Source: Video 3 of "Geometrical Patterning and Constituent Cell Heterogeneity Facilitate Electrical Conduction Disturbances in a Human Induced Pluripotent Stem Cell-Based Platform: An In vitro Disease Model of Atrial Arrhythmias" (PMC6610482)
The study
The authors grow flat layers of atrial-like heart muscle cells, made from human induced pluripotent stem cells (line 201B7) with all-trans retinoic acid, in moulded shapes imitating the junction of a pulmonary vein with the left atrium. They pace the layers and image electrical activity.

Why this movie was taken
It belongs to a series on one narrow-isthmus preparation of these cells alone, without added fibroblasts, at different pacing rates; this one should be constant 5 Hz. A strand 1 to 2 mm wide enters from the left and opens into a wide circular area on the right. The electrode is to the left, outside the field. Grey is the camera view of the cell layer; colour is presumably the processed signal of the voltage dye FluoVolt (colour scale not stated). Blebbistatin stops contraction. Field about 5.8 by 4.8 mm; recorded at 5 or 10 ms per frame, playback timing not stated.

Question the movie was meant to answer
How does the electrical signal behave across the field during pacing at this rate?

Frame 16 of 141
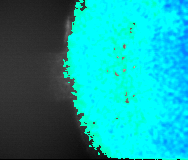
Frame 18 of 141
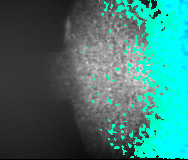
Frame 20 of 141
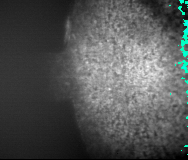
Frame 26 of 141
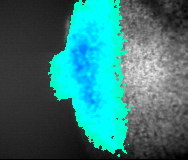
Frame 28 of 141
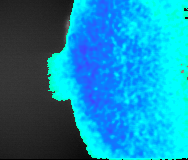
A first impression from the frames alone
Action potential duration alternates short-long-short although every beat conducts and onset stays regular. Frames: at matched phases 20 frames apart, the second beat has recovered much less than the first and third. About 2.5 mm of the midline is cleared at frames 18 and 58, but only about 1.3 to 1.7 mm at 38; the far fringe is thin at 20 and 60 and broad at 40. My earlier measurements follow this through seven beats (about 11.0 to 11.3 versus 12.2 to 12.3 frames along the midline), with under 0.2 frame difference at the mouth. Knowledge: alternans at fast rates can arise from incomplete recovery of ion channels or of calcium release, and steep gradients of alternans can lead to block. Inference: the one-to-one response hides an electrical instability that grows away from the mouth, so counting conducted beats would call this rate safe.

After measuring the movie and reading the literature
Hidden long-short heartbeat outlines the later failure zone
In one sheet of human atrial-like heart cells that follows every beat at 5 per second, beats already alternate long and short in a bull's-eye about 2.6 mm inside the wide area, and in the same sheet much the same area drops every second beat at about 6.5 per second; why that spot is weak is unknown, and it is also where the sheet glows brightest.

The tests that would settle the cause could not be run: raw traces, stimulus record, calcium imaging, a moved or dimmed light, and more sheets. What follows is one sheet.

At 5 Hz every beat conducts, but every second beat recovers late, in 7 of 7 beats. Coloured area at the matched recovery frame goes 7342, 10459, 7013, 10290, 6642, 10128, 6598 pixels. Along the distal midline duration alternates by about 1.3 frames (13 ms) at a low threshold and 0.9-1.0 frame at 30-50% of displayed peak; at the mouth it is about 0.1 frame. Near the peak (70%) the difference is small. The same measure gives nothing at 4 Hz. I regard it as real alternans, in phase across the sheet.

Two details change. Far from the mouth the long beat arrives 1-4 ms earlier and is slightly taller, which fits fuller recovery after a short beat. And the instability does not simply grow with distance: it is a bull's-eye about 2.6 mm inside the wide area.

At about 6.5 Hz the centre loses every second beat while excitation passes along both sides. The 5 Hz alternans map outlines that area (AUC 0.988; 0.979-0.988 for each of six beat pairs), whereas the same measure at 4 Hz does not (0.228). This is consistent with a rate scored as safe hiding coming failure. But alternans is not the only marker: duration at 4 Hz gives up to 0.934, and at equal brightness plain position does about as well.

The reason for the weak spot is untested. It lies on the brightest fluorescence, and brightness plus position explain 88% of the map; light, dye, cell density or culture centre could be involved. Against light alone, equally bright tissue alternates more downstream, the sheet without an isthmus shows a broad band and activity in the fibroblast mix ignores brightness. Mismatch at the mouth alone does not place the peak 2.6 mm away.

The source paper reports alternans at 6.5 Hz and in the fibroblast mix and suggests it is proarrhythmic; it shows 5 Hz only as 1:1 conduction. Two supplementary images opened black. Alternans islands leading to wavebreak are known in rat sheets (PMC4829862). What is left as new is the 5 Hz onset, its map and its overlap with later block. Video_4 and Video_5 are identical, so the 6 Hz movie could not be checked.

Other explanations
1) Display or processing artefact (about 3%). Against: a linear low-pass filter and polynomial drift correction (Methods) should not create a localised every-second-beat signal; none at 4 Hz or the mouth. For: only filtered, thresholded colour data exist; the difference is small at 70% of displayed peak.
2) Alternating stimulus or frame timing (about 2%). Against: mouth onset varies within about 0.17 frame, mostly slow drift; the effect is focal. The stimulus trace is not available.
3) Imaging light or dye effect as a contributor (about 25%). For: alternans peak (74, 147) sits on the brightness peak (71, 145); distal-band rho 0.97; brightness plus horizontal position explain 88% of the smoothed map. Against: at grey 140-155, alternans is 0.37 frame at column 85 and 1.29 at column 160; Video_7 shows a broad band, not a spot; Video_9 activity ignores brightness (rho 0.05). Brightness may instead report cell density or dye load, and the midline is the optical axis. The deciding test, moving or dimming the light, cannot be run here.
4) Source-sink mismatch at the mouth alone. Against: alternans is near zero there and peaks 2.6 mm in; strong alternans also occurs without an isthmus. A remote contribution of geometry is not excluded, and position does predict the block.

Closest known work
Nearest: PMC6610482, the source (opened): same sheet, alternans at 6.5 Hz and block distal to the mouth. New here: alternans at 5 Hz while conduction is 1:1, its bull's-eye map, and its overlap with the later block zone.
PMC4829862 (opened, passages): fast-paced neonatal rat ventricular sheets with 30% myofibroblasts and reduced connexin43 show islands of opposite alternans phase that lead to wavebreak at their borders. Same: local alternans in cultured sheets tied to failing conduction, and the general link from discordant alternans to block is already stated there. Differs: here one in-phase focus, no fibroblasts, human atrial-like cells, patterned shape, failure across the focus.
Not opened (title and start of abstract only): PMC11458432, concordant and discordant alternans maps in engineered tissue; PMC4357036, regional alternans in ischaemic rabbit heart; PMC9054908, light changing alternans via optogenetics. Fox et al. 2002 (transition to block in canine ventricle) and de Diego et al. 2008 are seen only as citations.

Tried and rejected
4 Hz as negative control: no alternans, slow drift only. Out-of-phase regions at 5 Hz: none credible; Video_7 does show opposite-phase regions with a shifting boundary, not pursued. Alternans as the unique predictor of block: rejected, because 4 Hz duration (AUC up to 0.934) and position at equal brightness do nearly as well. Light in Video_9: no support. Literature on dye photodamage causing local alternans: no direct match.

